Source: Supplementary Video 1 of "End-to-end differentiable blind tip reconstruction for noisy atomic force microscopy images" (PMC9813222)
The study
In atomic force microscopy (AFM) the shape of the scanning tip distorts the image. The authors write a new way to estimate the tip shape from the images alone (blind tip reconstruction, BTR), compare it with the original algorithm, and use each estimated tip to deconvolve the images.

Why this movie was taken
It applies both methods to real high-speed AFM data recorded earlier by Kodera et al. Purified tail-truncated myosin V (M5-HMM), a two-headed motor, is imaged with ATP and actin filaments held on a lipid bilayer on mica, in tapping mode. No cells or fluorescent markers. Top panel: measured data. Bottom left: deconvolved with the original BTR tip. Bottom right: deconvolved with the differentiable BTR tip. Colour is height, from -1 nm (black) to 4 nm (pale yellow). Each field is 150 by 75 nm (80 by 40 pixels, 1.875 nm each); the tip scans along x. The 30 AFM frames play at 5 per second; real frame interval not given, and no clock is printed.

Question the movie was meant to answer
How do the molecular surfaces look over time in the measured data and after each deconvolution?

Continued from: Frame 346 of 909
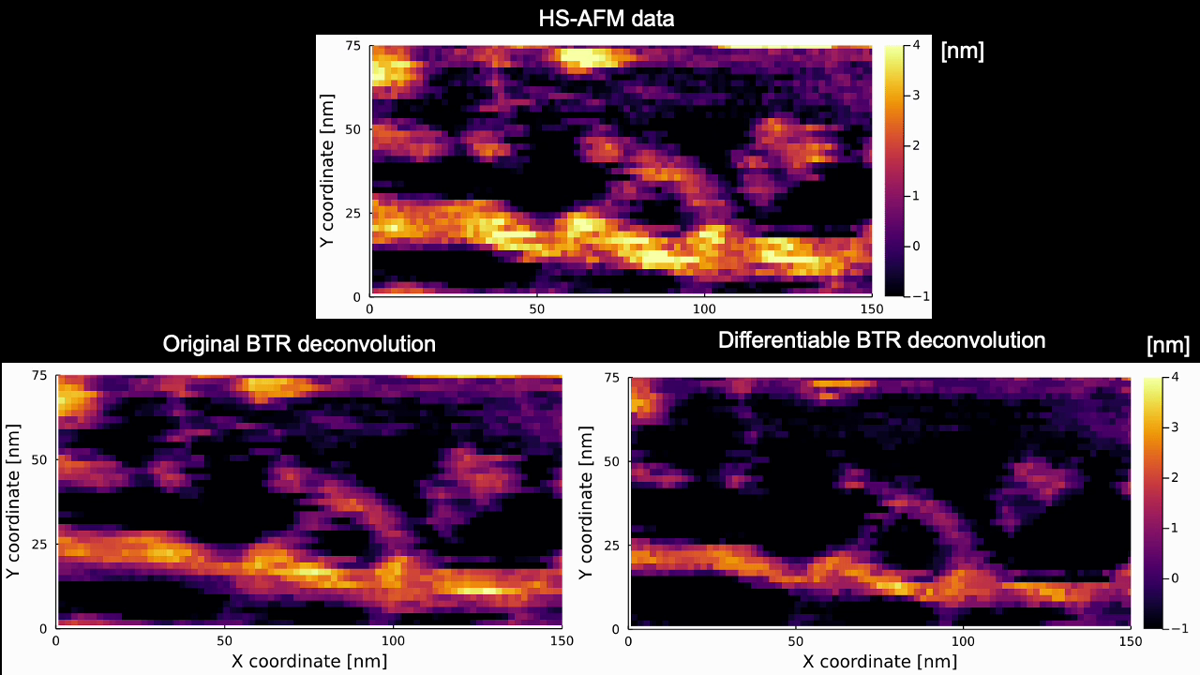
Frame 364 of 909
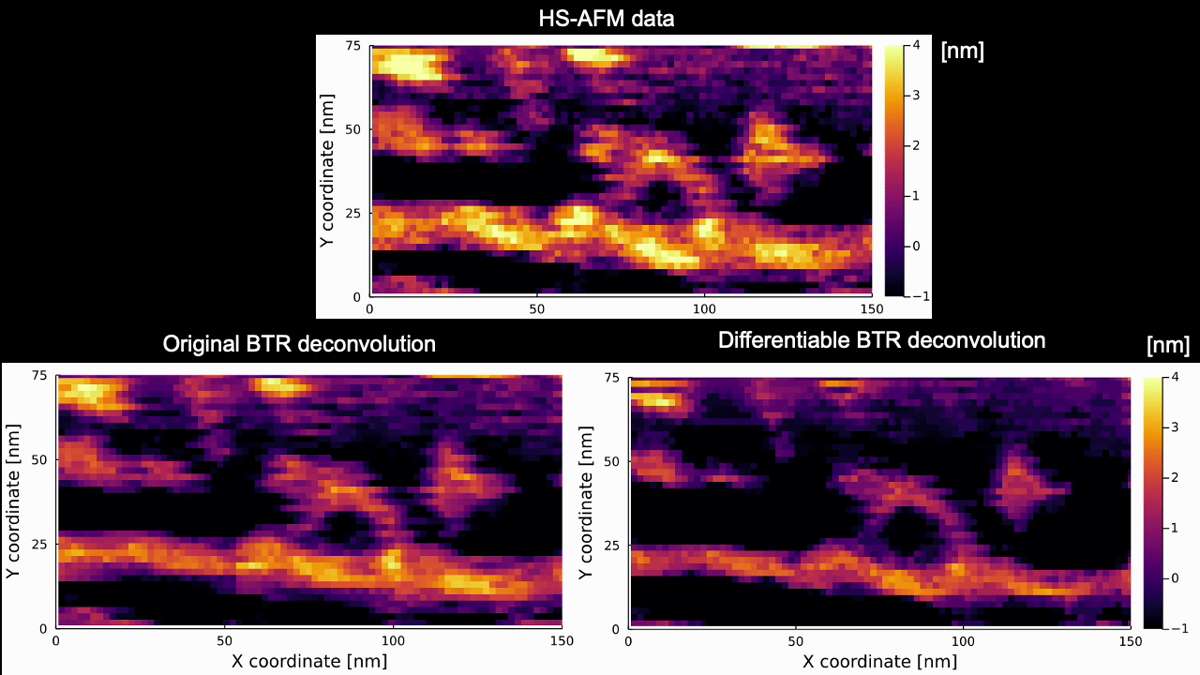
Myosin V takes its one step again, but this is the replay of the earlier step, not a second one. The trailing head lets go from the skewed arch. The motor then stays bound by its former leading head for two scans, first as a tall streaky arm, then as a broader mass, before a two-legged arch stands ahead. The sequence then restarts, so the final pose is the original wait, not a backward step.

The wait fills roughly 27 scans, and since it was under way at the start that is a minimum. If this is the recording published at 146.7 ms per scan and 1 µM ATP (PMC9100425), the wait lasted at least about 4 s, consistent with waiting for scarce ATP, which limits stepping at that concentration. The one-head-bound state filled about 0.3 s, more than ten times the 18 ms or so found in unobstructed molecules (PMC4391024). The off-filament body, probably a streptavidin obstacle, stands where the swinging neck passes, so it probably held the step up.

When the trailing head leaves, its tall spot vanishes while the neighbouring actin ridges stay, confirming that it was a head rather than actin. The arch's apex ends very roughly 35 nm forward, about one expected step, although the off-filament body blurs it.

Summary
Myosin V walks on actin by alternating two heads, each on a long neck. From earlier work, the rear head binds ATP and releases, the bound front neck swings forward, and the free head searches for a site ahead.

This record shows one M5-HMM dimer waiting and then apparently taking one step. From frame 1 until late in frames 116-164, about 27 scans, both heads mostly held sites about 40 nm apart while the necks changed shape. The leading neck dissolved into streaks around frame 112 and recovered by 116; this recurred for two scans before 164, with the head spot lost, and both legs returned. By frame 164 the trailing head had released and an arm pivoted forward on its partner, up to the off-filament body, probably a streptavidin obstacle. By 182 a two-legged arch stood ahead, its apex very roughly 35 nm farther along and the moved head about 80 nm beyond its old site.

The 30 scans fill about 182 video frames and then repeat, five passes in all, so frames 229-364 are replay rather than repeated steps. The recording appears to be one described elsewhere at 146.7 ms per scan and 1 µM ATP (PMC9100425). If so, the wait lasted at least 4 s and the one-head-bound state about 0.3 s.

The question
The movie answers this partly. In the measured data, actin and myosin look broad, with a changing neck arch, a pivoting arm and a final arch ahead. The original BTR slims actin moderately but keeps legs thick or fused. The differentiable BTR gives thinner molecules and wider gaps between legs, clearest at frames 1, 17, 110 and 182. At a height of 1 nm, actin averages about 13 nm wide in the measured data, 11 nm after the original method and 7 nm after the differentiable one. All three show the wait and step, so these do not depend on the tip estimate.

Sharper does not prove truer. Seven nanometres is close to actin's known diameter, but the figure depends on the height chosen. Streaks remain, and the differentiable version removed most of the trailing neck at frame 112, which the measured data kept.

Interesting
1. The leading neck twice became streaky and recovered without a step, and its head spot was lost only in the second episode (frames 112-116 and 321-346). This may be foot-stomping, which earlier HS-AFM work saw often (PMC4256461). Optical tracking found leading-head release in only about 3% of steps at 1 µM ATP and suggested that the AFM tip or low ATP could explain the difference (PMC4391024). Confidence is moderate for the second episode and low for the first. Faster scans at several tapping forces and nucleotide levels, with repeated molecules, would test it.

2. Neck curvature varied too much to predict walking direction, but the arch's lean did not. In all 24 clear two-legged scans before the step, the junction sat about 4 nm nearer the leading head than the midpoint, with the trailing neck sloping more gently. Strain between a swung rear neck and an unswung front neck could set this lean. Confidence is moderate, because a skewed tip could lean the arch too and this is one molecule. Reversing the scan direction, and measuring many molecules on actin of known polarity, would test it.

3. The step was probably slowed by an obstacle. The swinging neck met the off-filament body, and one head stayed off actin for two scans, far longer than the 18 ms or so seen in unobstructed molecules (PMC4391024). In the earlier HS-AFM work, streptavidin was added for this purpose (PMC4256461). The knob that joined the arch in several scans stayed behind after the step (frame 182), so it too is probably streptavidin rather than the coiled coil. Confidence is fairly high that neither is part of the motor, and moderate that the body caused the delay, because the tip could also hold the neck. Comparing steps past and away from such obstacles would test it.

